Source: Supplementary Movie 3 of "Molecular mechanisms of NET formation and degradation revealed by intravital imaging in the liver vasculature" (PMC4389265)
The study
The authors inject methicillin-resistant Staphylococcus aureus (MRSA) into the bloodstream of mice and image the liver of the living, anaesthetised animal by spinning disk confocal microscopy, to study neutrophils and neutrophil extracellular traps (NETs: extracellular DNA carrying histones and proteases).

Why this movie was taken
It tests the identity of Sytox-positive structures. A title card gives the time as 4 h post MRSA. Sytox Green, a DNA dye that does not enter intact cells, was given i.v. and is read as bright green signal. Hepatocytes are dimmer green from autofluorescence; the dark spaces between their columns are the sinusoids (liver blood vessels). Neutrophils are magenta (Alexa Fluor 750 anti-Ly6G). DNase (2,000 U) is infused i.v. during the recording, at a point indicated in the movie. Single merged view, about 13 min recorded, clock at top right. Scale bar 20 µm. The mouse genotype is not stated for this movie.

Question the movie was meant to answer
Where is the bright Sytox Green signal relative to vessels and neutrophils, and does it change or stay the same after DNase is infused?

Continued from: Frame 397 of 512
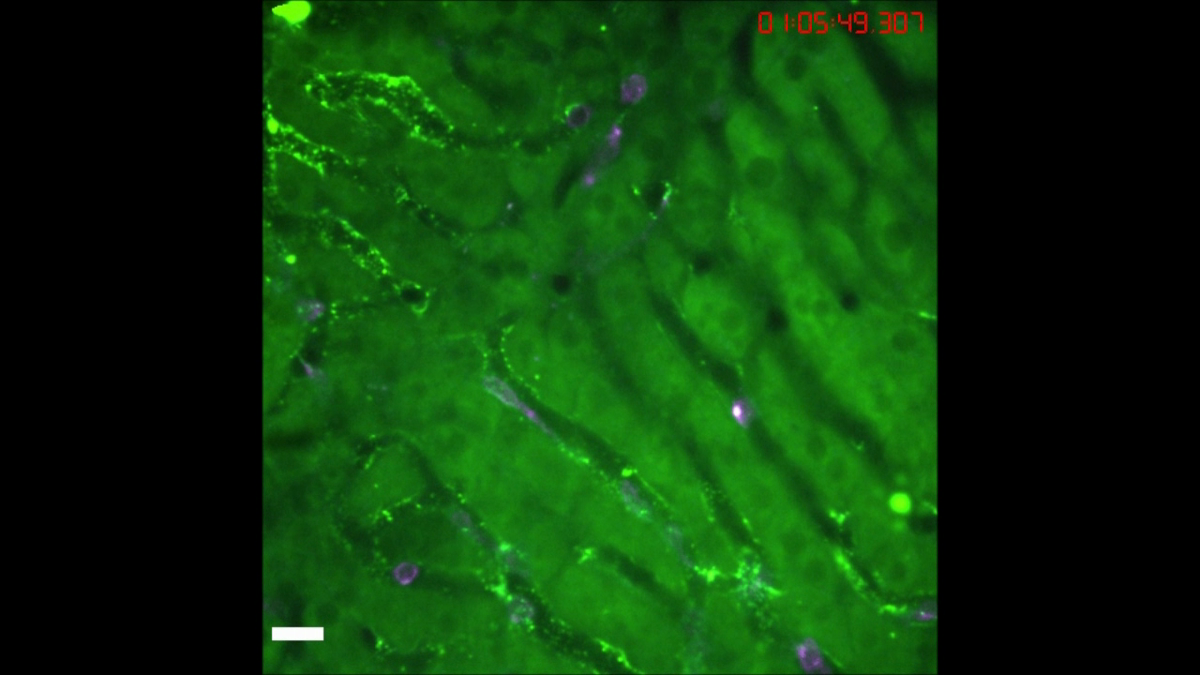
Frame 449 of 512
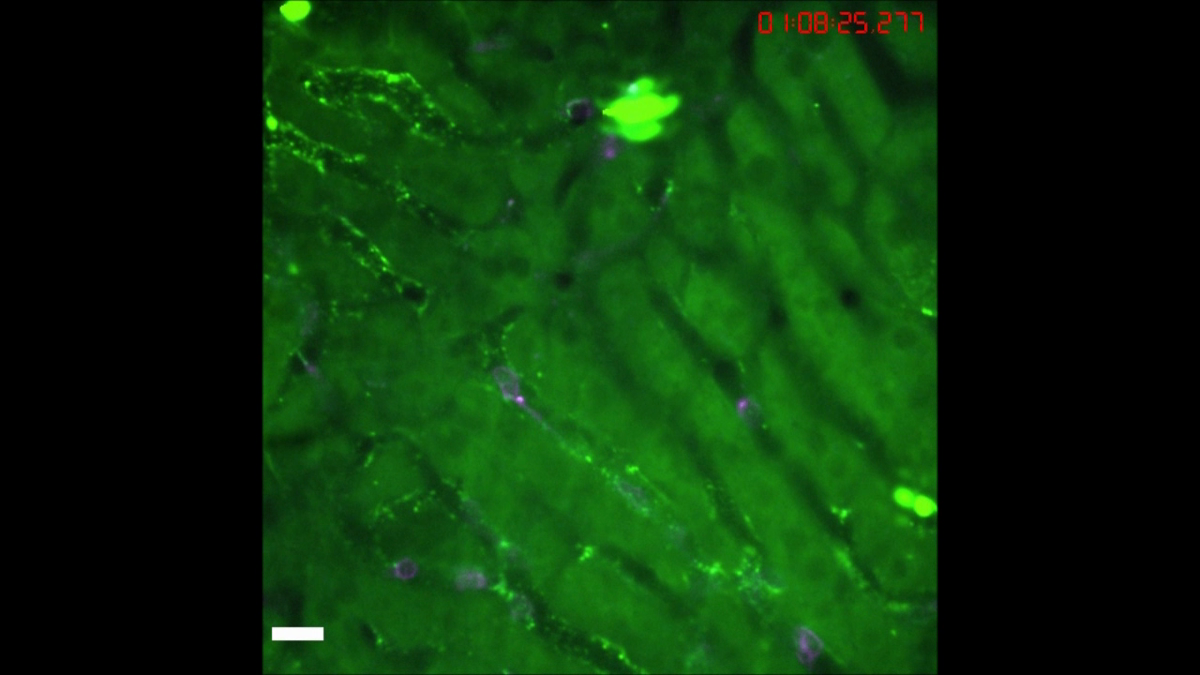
Large DNA-rich material has probably arrived in the blood and lodged where the upper neutrophils sit. Between 1:06:55 and 1:07:01 a saturated Sytox mass appears there. Its straight leftward tail, which crosses a neutrophil and neighbouring tissue, is probably detector smear, and its side lobes are probably optical ghosts, since the small round bodies show similar ones about 9 µm away. The core is therefore nearer 11 µm wide and 20 µm long, still large enough to jam in a sinusoid, and its far end advances about 12 µm over the interval. A clump of dead cells or chromatin would fit. Lysis on site is less likely for the four neutrophils visible around it, because all keep their Ly6G outlines as it appears, though an unlabelled cell could have burst. A second compact body likewise joins the earlier one on the right by 1:07:19, which supports arrest of circulating debris.

At the lower-left junction, a neutrophil leaves the DNA-rich area and crawls about 10 µm in 80 s, so exposed DNA does not hold every neutrophil.

Wall DNA loses about 40% of its signal while hepatocytes dim by little more than a tenth. Part of this is a sudden dip at 1:08:19 that partly recovers by 1:08:25, as a focus shift would do. With no DNase marked, this is still not evidence of digestion.

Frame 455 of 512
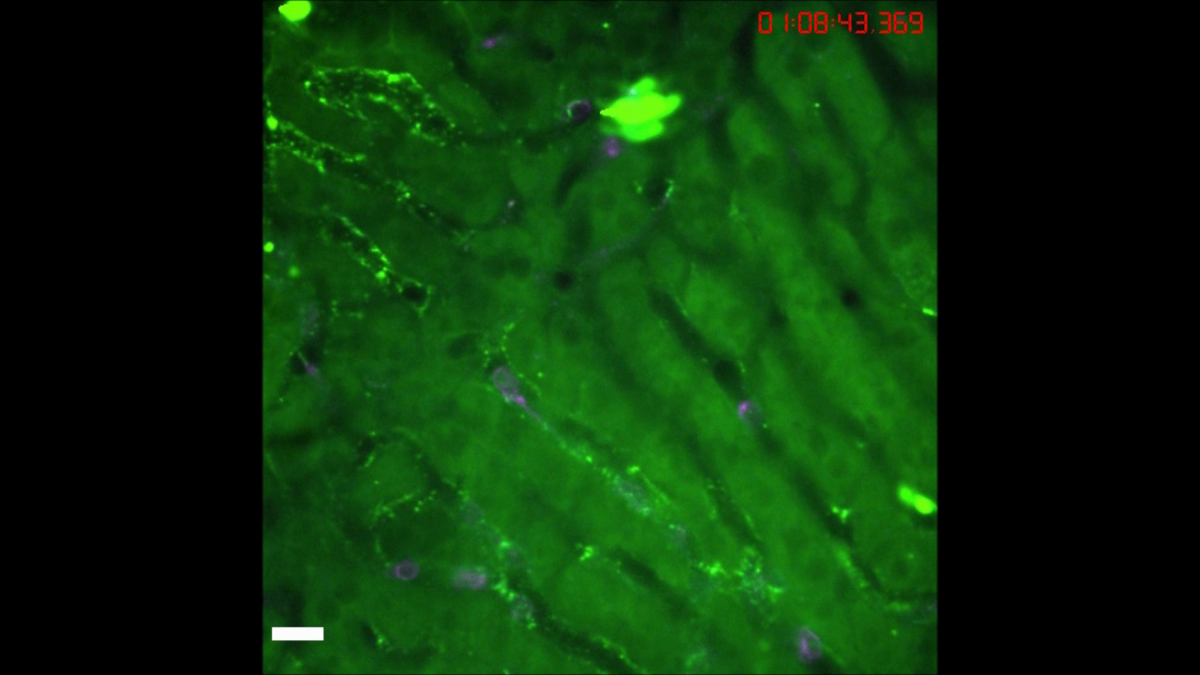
The wall-bound DNA withstands blood flow for another 18 s. The beaded linings of the upper-left sinusoids and the clumps at the lower junctions keep their pattern and brightness, with no clear loss and no DNase infusion marked. This extends the baseline but cannot show whether the material is sensitive to DNase.

The large mass keeps its place beside the upper neutrophils, with its core almost unchanged. The joined pair on the right holds its round outlines until 1:08:37, then shrinks by nearly a third at 1:08:43 and looks narrower. Soft dead-cell material squeezed by flow, or starting to shift or break up, could do this. A focus shift is less likely, because wall DNA elsewhere keeps its brightness and tissue detail stays equally sharp. Losing part of one body would not by itself indicate digestion when the fine wall strands, probably more accessible to enzyme, persist.

Near the upper edge, a faint Ly6G-positive neutrophil becomes clearer as its signal gathers into one bright pole, probably because it is polarising, crawling or shifting into the focal plane. Hepatocyte nuclei still exclude Sytox.

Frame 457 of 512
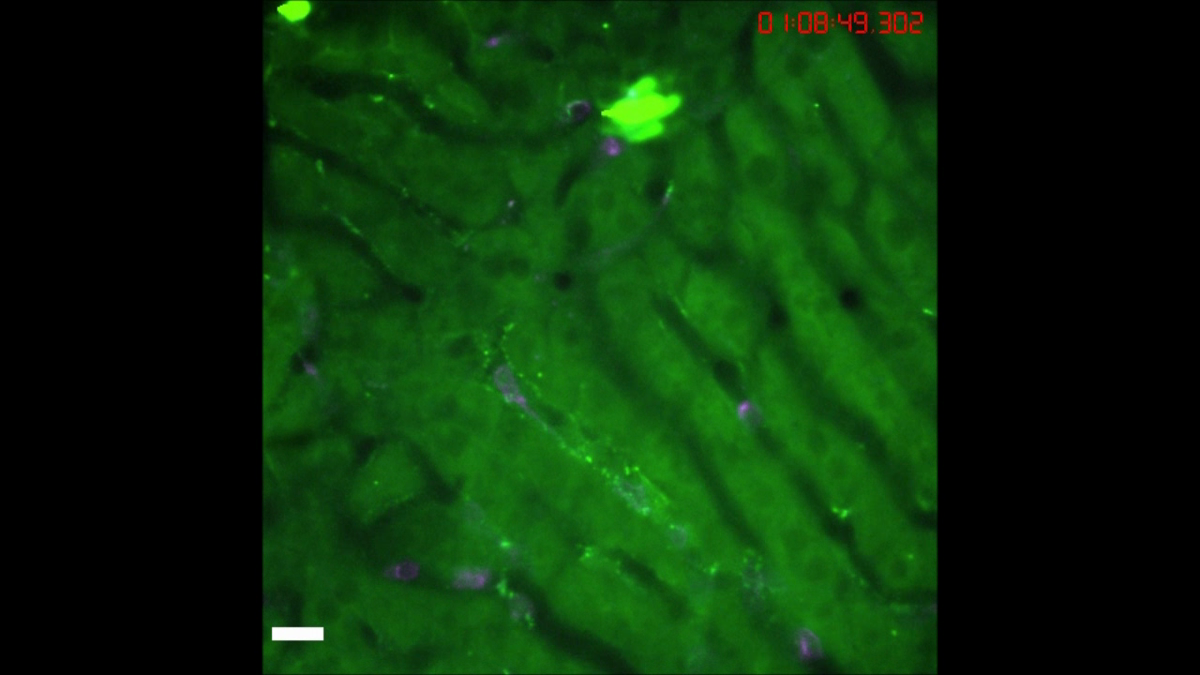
Much of the wall-bound DNA disappears within about 6 s, which suggests that infused DNase has reached the sinusoids, although no infusion mark is visible. The beads of the upper-left vessels lose more than four-fifths of their brightness and those of the lower-left and lower-right vessels well over half, while the central neutrophil-lined sinusoid keeps all of its signal. That sinusoid also took up the dye slightly later than the others, so blood-borne enzyme arriving by the same route could explain this pattern. Neutrophils stay in place, the tissue does not drift and hepatocyte autofluorescence falls by only a few percent, which argues against bleaching or gross movement.

Several sinusoids also look darker and more open, so a pulse of flow from the injection, or a slight focus shift, may contribute. If DNase is the cause, it probably cuts the strands while flow removes the fragments.

The joined bodies on the right vanish, leaving an open channel; they were probably dislodged, though rapid digestion cannot be excluded. The large upper mass keeps its full core. Six seconds is too short to tell whether its chromatin resists digestion or is simply reached later.

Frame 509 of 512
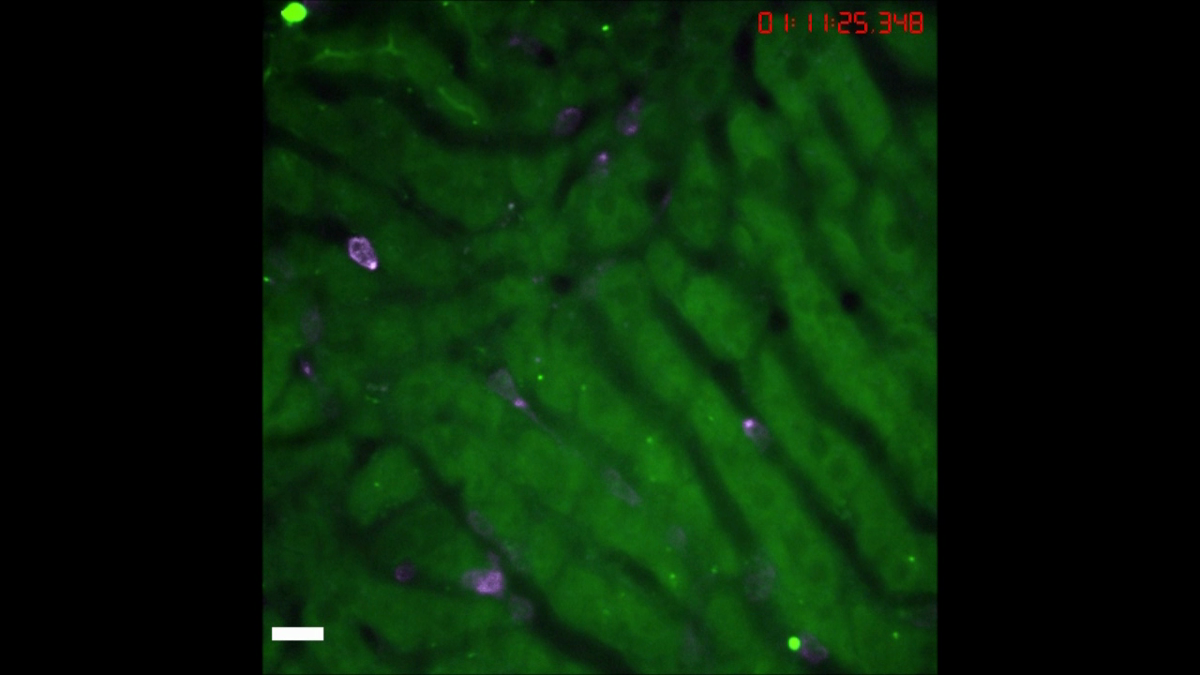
The remaining wall-bound DNA disappears, with the central sinusoid losing its beads over about 18 s, while its stretched neutrophils stay attached. The loss is far faster than the baseline decline, hepatocyte autofluorescence drops only about a tenth meanwhile, and no strands return for over two minutes. This fits DNase cutting accessible DNA, and the blood visibly carries material off: at 1:08:55 a Sytox-positive plume more than 40 µm long runs from the large upper mass along a vessel to the upper edge, fading by 1:09:07. The mass shrinks to a wedge by then and a faint trace by 1:09:37, so it was dissolved, broken up or both. The neutrophils beside it, whose Ly6G stayed visible throughout, remain, and one creeps away. These neutrophils evidently do not need that DNA to stay adherent.

A compact Sytox-positive body lodges beside the lower-right neutrophil by 1:09:31 and persists, as does the one at the upper-left edge. Detectable Sytox therefore remains, and condensed dead-cell nuclei probably resist digestion. Fine branching lines between upper-left hepatocytes grow brighter as the tissue dims, perhaps bile canaliculi collecting a fluorescent compound.

By 1:10:19 a strongly Ly6G-positive neutrophil arrests in a cleared upper-left sinusoid and changes shape, so recruitment continues without visible wall DNA.

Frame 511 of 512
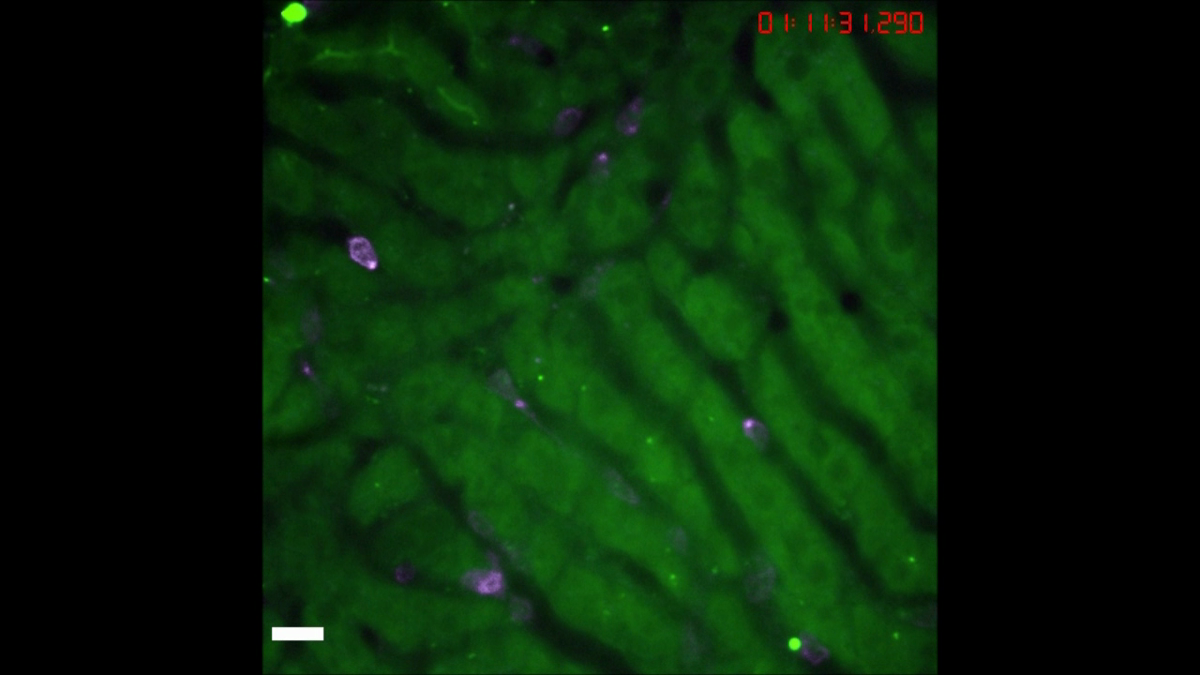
The liver stays in its cleared state for the last 6 s: no wall-bound DNA reappears, the neutrophils hold their places, and the compact Sytox-positive bodies stay lodged. Slight changes in the hepatocyte outlines are within a small focus shift.

Most of the bright Sytox signal therefore lay along the sinusoid walls, beside some neutrophils but also far from any. It kept its place while dimming unevenly for several minutes, then was lost within about half a minute, while most neutrophils stayed attached. That fits DNA anchored to endothelium and open to DNase, as NETs would be. Because no infusion mark was visible, I inferred the enzyme's arrival from the loss itself. In a companion recording of this study, where the injection is marked, wall signal took about two minutes to fall halfway to its final level, so the much faster loss here could include stripping by a flow pulse; only a vehicle infusion would separate the two. The lodged bodies may simply retain dye, so they do not prove that newly released DNA would be stained. Neither the source of the DNA nor the fate of NET proteins is shown.

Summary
Liver sinusoids carry slow blood between hepatocyte plates, so circulating neutrophils can adhere to their walls. In this mouse, 4 h after MRSA, Ly6G-positive neutrophils were already in the sinusoids. By 1:00:37 several were polarised and a few crept slowly. Sytox then revealed exposed DNA as beads and strands along vessel walls, between about 1:01:49 and 1:02:25; rapid, vessel-following staining suggests dye reaching existing DNA, not simultaneous release. The wall DNA kept its place but dimmed gradually until 1:08:43, in the lower and central vessels well beyond hepatocyte autofluorescence. Meanwhile, compact Sytox-positive bodies arrived and lodged, including a large mass at 1:07:01, probably dead cells or chromatin. Much of the wall DNA vanished between 1:08:43 and 1:08:49, and nearly all had gone by about 1:09:07, probably because DNase cut it and blood carried the fragments away. At 1:08:55 a plume of Sytox-positive material streamed from the large mass along a vessel; the mass was a faint trace by 1:09:37. Most neutrophils stayed attached, and another arrested in a cleared vessel by 1:10:19. No wall DNA had returned by 1:11:31.

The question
Before the loss, bright Sytox signal lined sinusoid walls, beside some neutrophils but also along stretches without any; separate compact bodies sat in vessels (frames 345 to 455). The wall signal then disappeared abruptly, first in most vessels and about 12 to 18 s later in the central one, which had also stained last (frames 455, 457 and 463). It stayed absent (frame 511), while most neutrophils remained and hepatocyte autofluorescence fell only modestly. Some compact bodies persisted.

The movie answers the location and loss clearly, but attribution to DNase only partly. No infusion mark appears in any frame, so whether signal changed "after DNase" rests on inferred timing. In a companion recording with a marked injection, the loss also followed DNase but took minutes, so flow may have added to the sudden loss here. Sensitivity to DNase would support extracellular DNA, not identify neutrophils as its source.

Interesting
First, most neutrophils kept their places after the wall DNA vanished, and one arrested afterwards. Adhesion therefore probably does not need that DNA, although residual NET proteins could still hold cells. I am fairly confident of the observation. Tracking neutrophils with DNase or vehicle, while labelling histones and elastase and blocking adhesion receptors, would test this.

Second, wall DNA was dense in left and lower sinusoids but sparse at upper right, far from simply matching neutrophil positions. It may reflect local release, flow or von Willebrand factor anchoring. Uneven dye delivery is possible, although the upper-right lumens also brightened somewhat as the dye arrived, which scattered light could mimic. My confidence is moderate; a plasma tracer and endothelial labels in the same field would help.

Third, smooth branching lines between upper-left hepatocytes gain contrast steadily from about 1:03 to 1:11:31, while the surrounding tissue dims. The rise began well before the wall DNA was lost, so its clearing did not simply expose them. They could be bile canaliculi collecting dye or another fluorescent compound; in other work an injected fluorescent bile salt concentrates in mouse canaliculi within minutes (PMC5316407). My confidence is moderate for the brightening and low for the cause, because a slow focus change could contribute. A canalicular marker, with and without Sytox, would decide.

